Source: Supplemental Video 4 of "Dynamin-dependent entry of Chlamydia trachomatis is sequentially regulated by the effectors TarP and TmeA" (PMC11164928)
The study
The authors add infectious Chlamydia particles (elementary bodies, EBs) to cultured cells and film host proteins during invasion. They ask whether the host membrane-cutting GTPase dynamin 2 (Dyn2) takes part, and how it relates to proteins the bacterium injects and to host signalling.

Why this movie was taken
It compares untreated cells with cells given EHop-016 (10 µM), an inhibitor of the host GTPase Rac. Live Cos7 cells (monkey kidney, fibroblast-like) make GFP-tagged normal Dyn2 (green, label "Dyn2 WT"). Wild-type C. trachomatis serovar L2 EBs, stained with the dye CMTPX, are red (label "CTL2 WT"); about 20 EBs were added per cell. Top row: mock; bottom row: EHop-016. Each row has three panels, probably separate fields, but the paper does not say. Spinning disk confocal, one image every 20 s for 30 min; no clock is printed, and whether the panels share a start time is not stated. No scale value is printed.

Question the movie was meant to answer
What does the Dyn2 signal do around the bacteria over time, and does it differ with the Rac inhibitor?

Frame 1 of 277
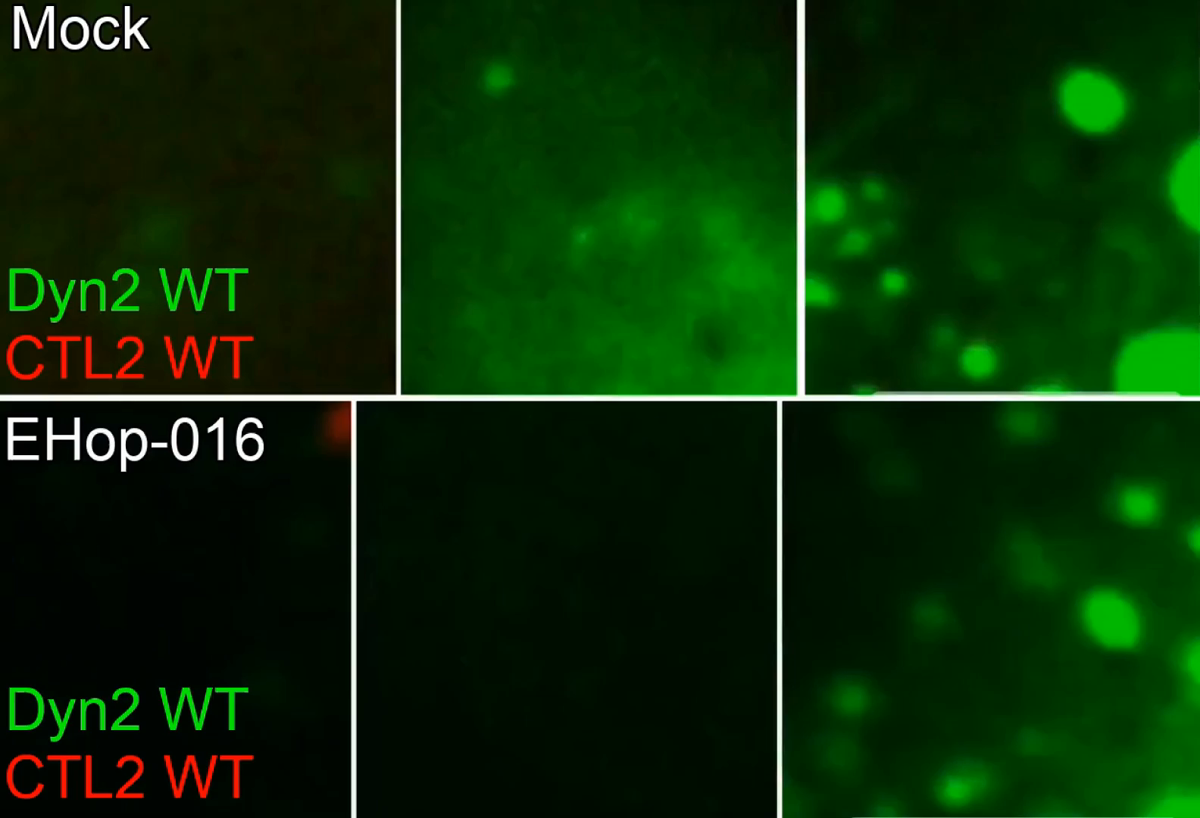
Dyn2 is a host GTPase that assembles into collars around the necks of budding membrane and, by hydrolysing GTP, helps cut them; it also binds actin regulators. It is mostly cytosolic and gathers briefly where membrane is being remodelled. Chlamydia EBs, about 0.3 µm across, cannot divide outside a host. In other work they attach, inject effectors such as TarP and TmeA, and drive Rac- and Arp2/3-dependent actin assembly that helps the membrane engulf them. EHop-016 blocks Rac activation by Vav exchange factors, so the experiment asks whether Dyn2 gathering at EBs depends on Rac signalling.

At this point the cells show Dyn2 before any clear response to bacteria. The only obvious EB lies at the edge of the first inhibitor field, with no Dyn2 enrichment beside it. The middle mock cell holds mainly diffuse Dyn2 with a few small puncta, which could be endocytic sites. The third field of each row contains large, bright Dyn2 bodies without evident EBs, probably aggregates or Dyn2-rich compartments from overexpression, so Dyn2 spots alone do not mark invasion. The other fields are very dim. Because this baseline varies within both treatments, it says nothing yet about Rac; each EB site must be judged against its own surroundings.

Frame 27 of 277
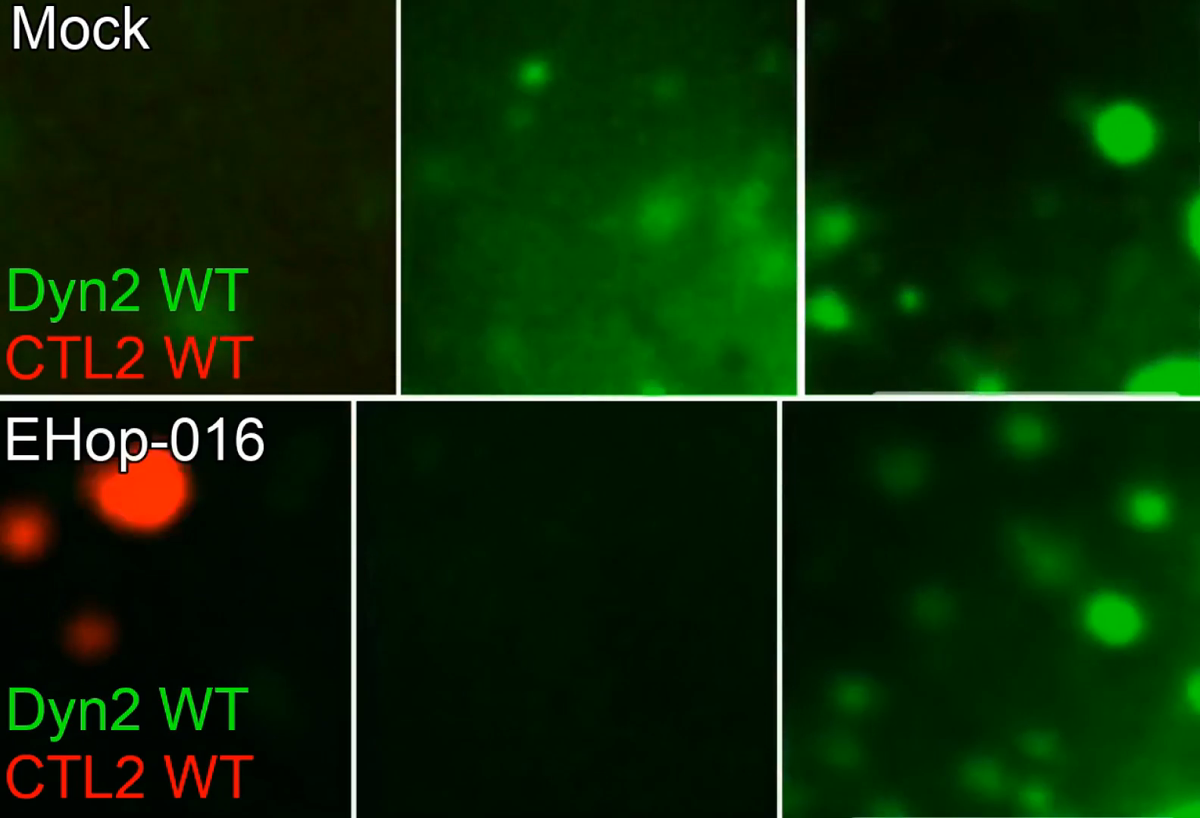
Chlamydia particles are now reaching the first inhibitor-treated field, but the host shows no Dyn2 response to them. The particle at the edge has gone; two others arrive, then a much larger, brighter body, probably a clump of EBs, since a single EB is far smaller. Their sudden appearance fits particles settling from the medium into focus. The first two stay nearly in place afterwards, which hints at attachment. In other work EBs first bind surface heparan sulfate, a step not expected to need Rac. Dyn2 stays near background around all three, but so little is visible here that this cannot yet be credited to EHop-016: the contact is recent and the cell may express little GFP-Dyn2.

In the middle mock cell, Dyn2 becomes patchier without any evident EB, probably reflecting ordinary membrane traffic or a focus shift. The large Dyn2 bodies in the third mock field shift and some small ones vanish, so they are mobile or leaving the focal plane.

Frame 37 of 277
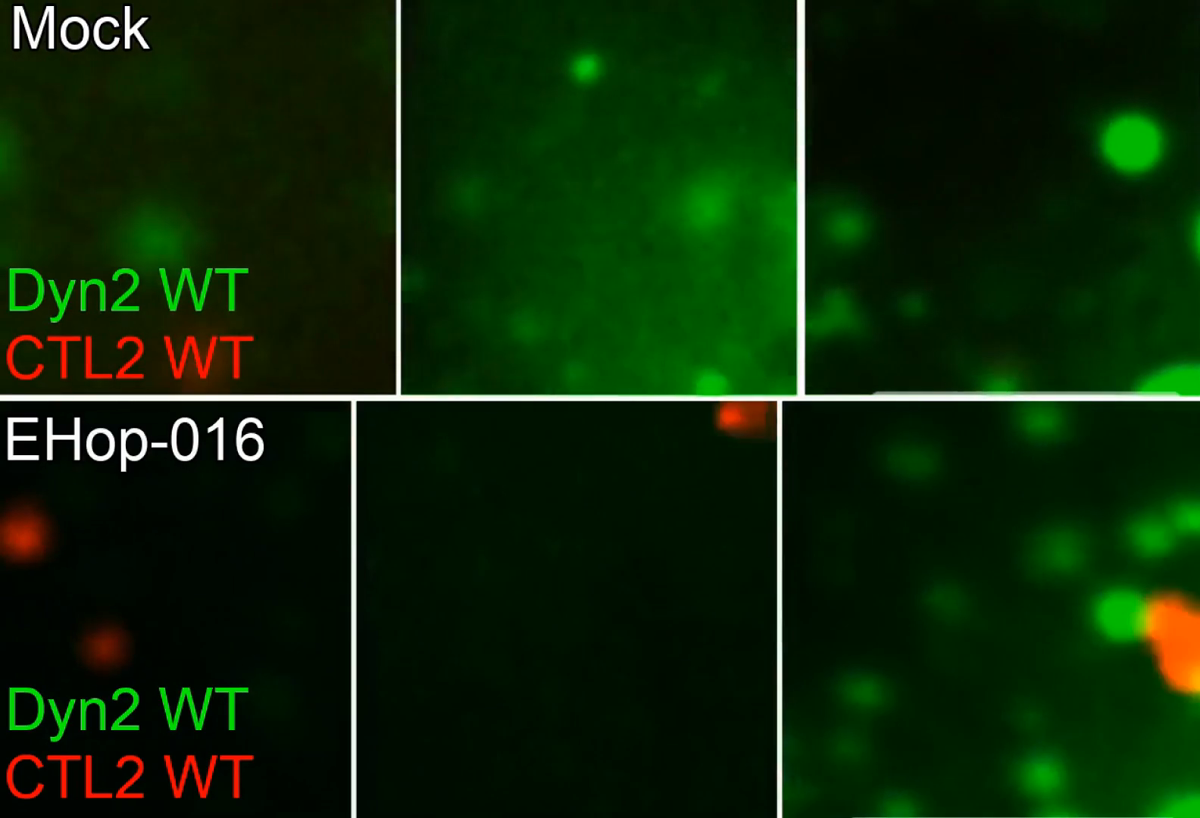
Chlamydia particles keep arriving, and the two treatments still show no clear Dyn2 recruitment. In the first inhibitor field the large clump vanishes within a few frames, so it was probably floating past and not settling, as I suggested earlier. The two smaller EBs remain with only slow drift, which strengthens the case for attachment, yet no Dyn2 builds up around either. EBs also enter the corner of the second inhibitor field, again without Dyn2.

In the third inhibitor field, a large clump lands against a bright Dyn2 body that was already there, so the contact cannot be read as recruitment. The mixed signal where they meet could be simple overlap.

In the first mock field a diffuse Dyn2 patch strengthens while a faint CTL2 signal appears nearby. They do not coincide, so this may be a Dyn2 structure moving into focus. The puncta in the middle mock cell shift together, suggesting cell or stage drift, not individual vesicle transport.

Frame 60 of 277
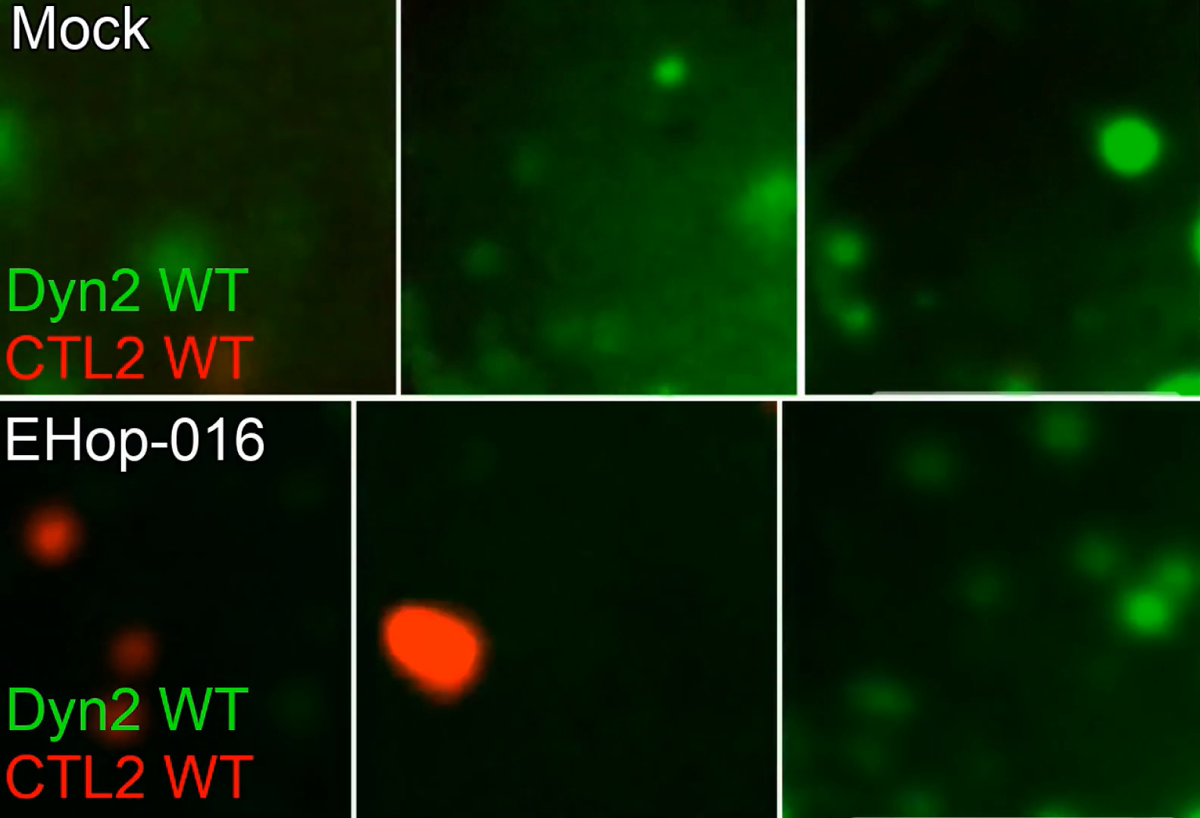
Small EBs are holding on to the inhibitor-treated surface without gathering Dyn2, while the large clumps only pass by. In the first inhibitor field the two EBs shift the same way and keep their spacing, so they are probably bound to one surface that drifts as a whole; a third, fainter EB joins beside the lower one. Dyn2 stays at background around all three. With so little GFP-Dyn2 visible there, weak recruitment could be missed.

In the third inhibitor field the clump crosses past the bright Dyn2 body and disappears, so it did not land as I wrote. The Dyn2 body stays put, which supports chance overlap. The Dyn2 bodies there then dim gradually, probably from bleaching or focus loss. Another clump has just appeared in the second inhibitor field, without Dyn2.

In the third mock field, a faint CTL2 signal persists beside a Dyn2 spot at the lower edge. This is a possible invasion site, but Dyn2 was already there and does not clearly build up.

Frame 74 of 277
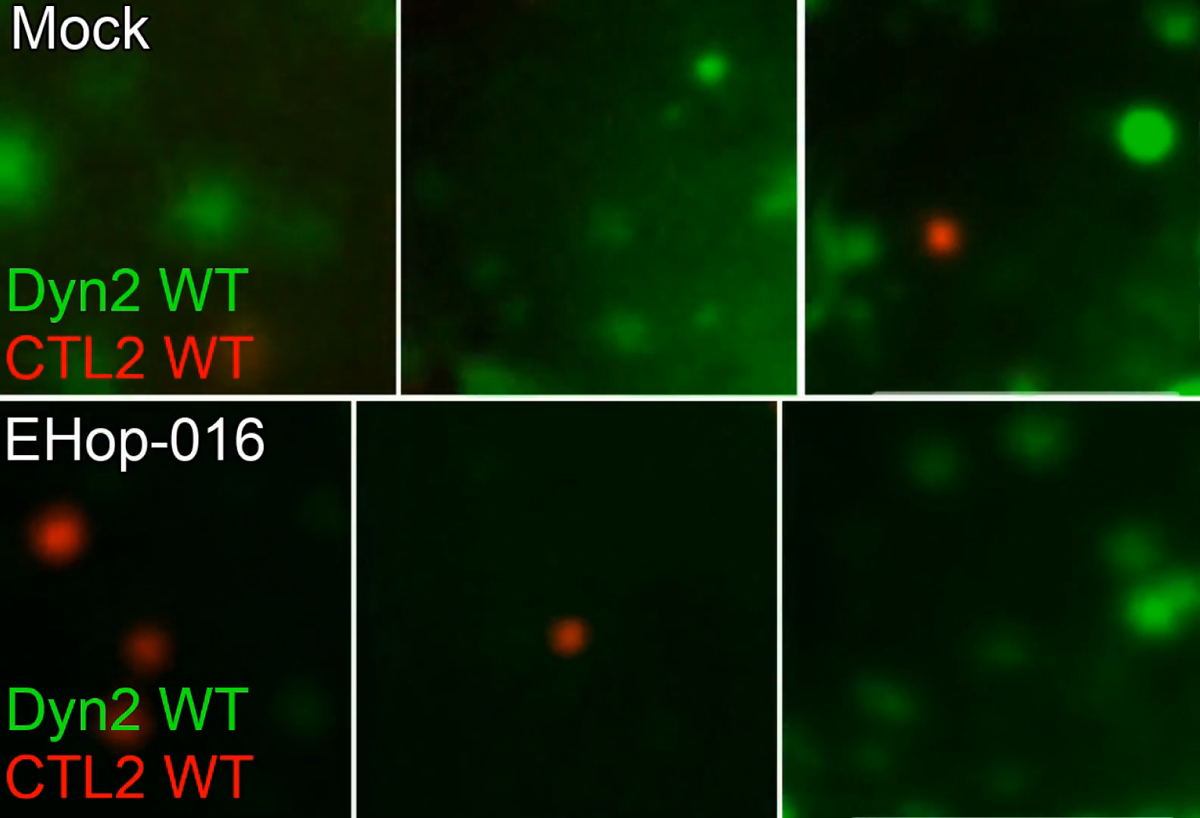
Individual EBs have now settled in both treatments, giving the first clear mock site to compare, and neither EB has drawn in Dyn2 yet. In the third mock field, a single EB appears early in the interval and barely moves afterwards, which suggests attachment. In the second inhibitor field, the large clump leaves and a single EB then appears elsewhere and also holds its place. At one image every 20 s, the mock EB has been visible for about 80 s and the inhibitor-treated one for only about 20 s, probably too short to tell whether recruitment will follow. The older EBs in the first inhibitor field also remain without Dyn2. Arrival and attachment therefore seem to tolerate EHop-016.

In the first mock field, two Dyn2 patches brighten abruptly together with no EB on either, which fits a focus shift better than local recruitment. Dyn2 at the left of the third mock field becomes irregular, perhaps a moving membrane edge, but away from the EB. The possible invasion site below it has lost most of its CTL2 signal without Dyn2 building up, so it now looks less convincing.

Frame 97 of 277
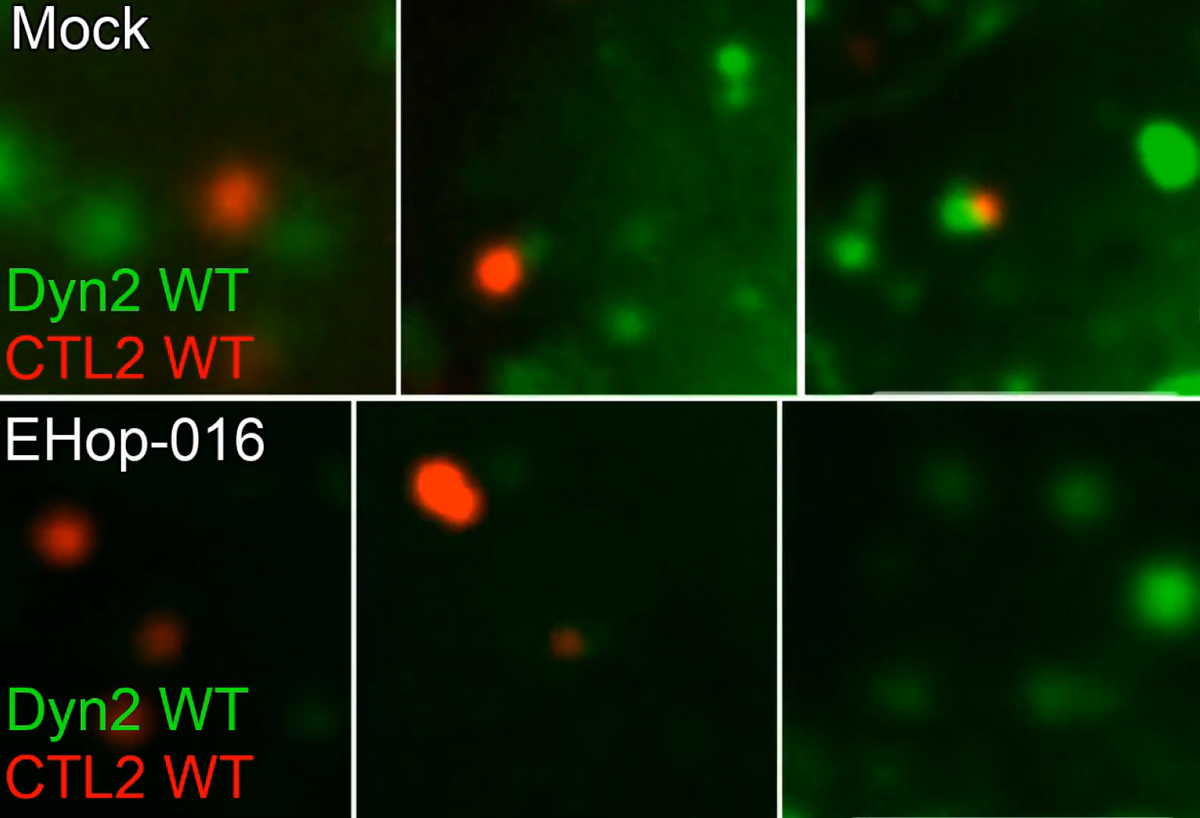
The mock cell in the third field now shows the first convincing Dyn2 gathering at a single EB. The EB had stayed bare since attaching. Dyn2 then appears at its lower edge and within about a minute becomes a bright body pressed against one side, while the EB shifts slightly away from it. The older Dyn2 spot nearby is still separate, so this looks like new local accumulation, though a mobile Dyn2 body docking there cannot be excluded. The lag of a few minutes after arrival would suit effector delivery and actin assembly preceding Dyn2, but neither is labelled, and no scission or uptake is shown.

Attachment alone is not enough so far: an EB newly settled between two existing Dyn2 patches in the first mock field has gathered none. The inhibitor-treated EBs, some older than the responding one, also remain without clear Dyn2. That fits a Rac requirement, but rests on one responding EB and very dim inhibitor fields. Large CTL2 bodies in both middle fields have only just arrived.

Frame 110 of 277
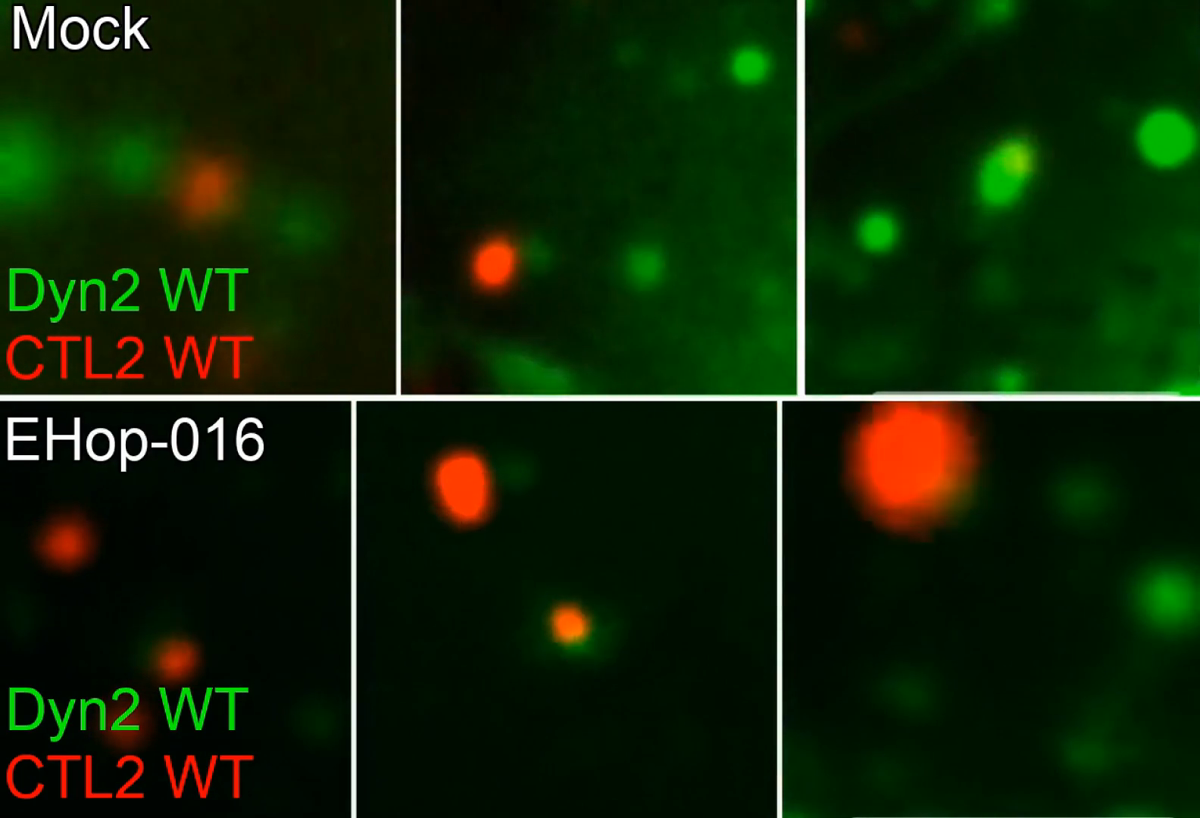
In the third mock cell, Dyn2 moves from one side of the responding EB to overlapping it, so this site persists and develops. Over roughly a minute and a half, the Dyn2 body swings beneath the EB, then elongates until it covers it, while the CTL2 signal weakens. The pair travels together, farther than neighbouring Dyn2 bodies drift, which suggests a physical link. Dyn2 may be spreading over membrane folding around the EB, perhaps on an actin-rich cup, but a docked Dyn2 compartment or the EB sinking out of focus would look similar. A scission collar should be smaller and briefer; uptake is not shown.

EHop-016 may not abolish Dyn2 gathering, which weakens my earlier reading of a Rac requirement. In the second inhibitor field, the single EB brightens, probably coming into focus, and now has a faint Dyn2 halo, much weaker than at the mock site. The nearby large CTL2 body shows no comparable halo. In the first mock field, the EB drifts against an existing Dyn2 patch without clear build-up.

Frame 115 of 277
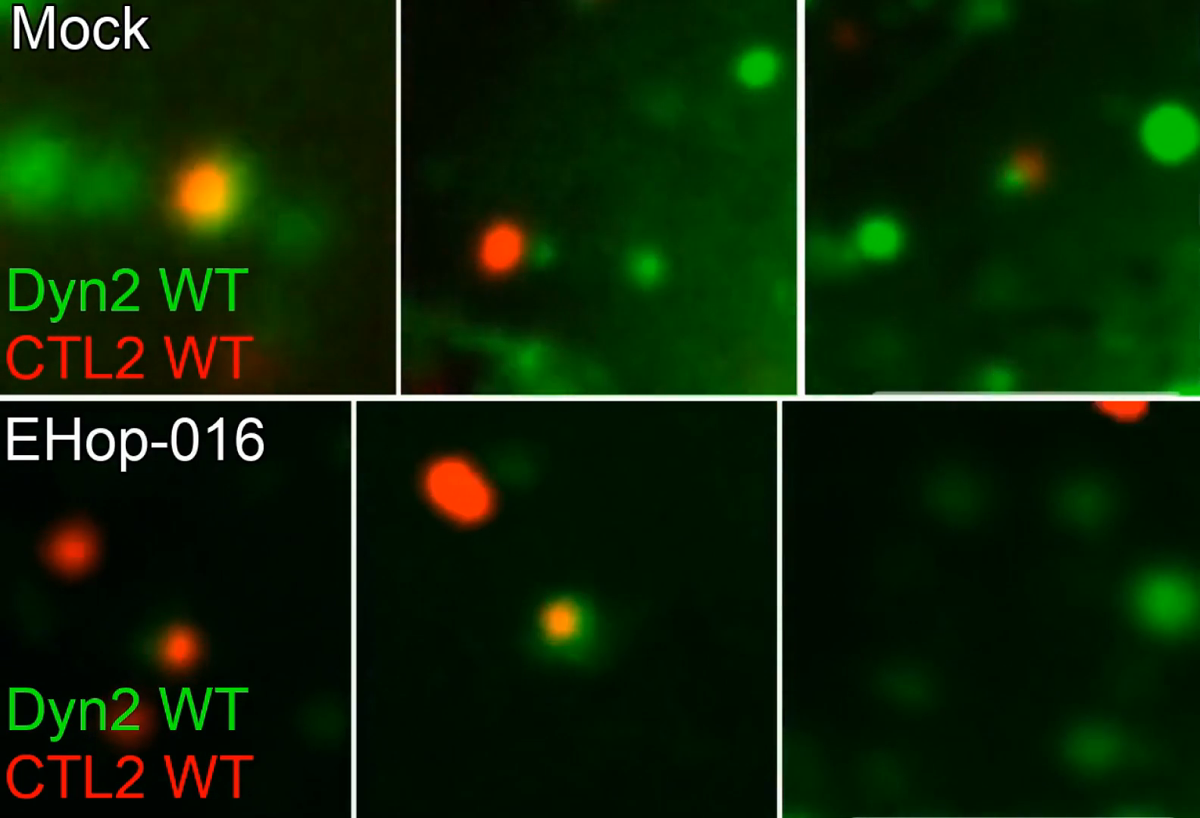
Dyn2 is now leaving the first responding EB in the third mock field, so its gathering there is transient. Over about 40 s the Dyn2 body shrinks to a small remnant on one side and the CTL2 signal no longer sits under it. Neighbouring Dyn2 bodies stay bright, which argues against bleaching or a field-wide focus change, though a docked Dyn2 compartment could have slipped out of plane. Rapid release would fit disassembly once local membrane remodelling ends, but the EB is still there and nothing shows that it is inside.

In the first mock field, Dyn2 flanks the previously bare EB, then brightens over it within a single 20 s step. The EB also sharpens, so focus contributes, but nearby Dyn2 patches do not brighten to match, so local recruitment is likely.

Under EHop-016, Dyn2 at the single EB in the second field roughly doubles over the same 40 s and becomes a halo that is thicker on one side. It began about three minutes after that EB arrived, as at the first mock EB. Rac inhibition therefore seems not to block or clearly delay recruitment at this site, although the signal stays well below the mock peak. In the first field, a very faint one-sided Dyn2 haze appears by one long-attached EB. The third field's clump has left, leaving no clear Dyn2 response.

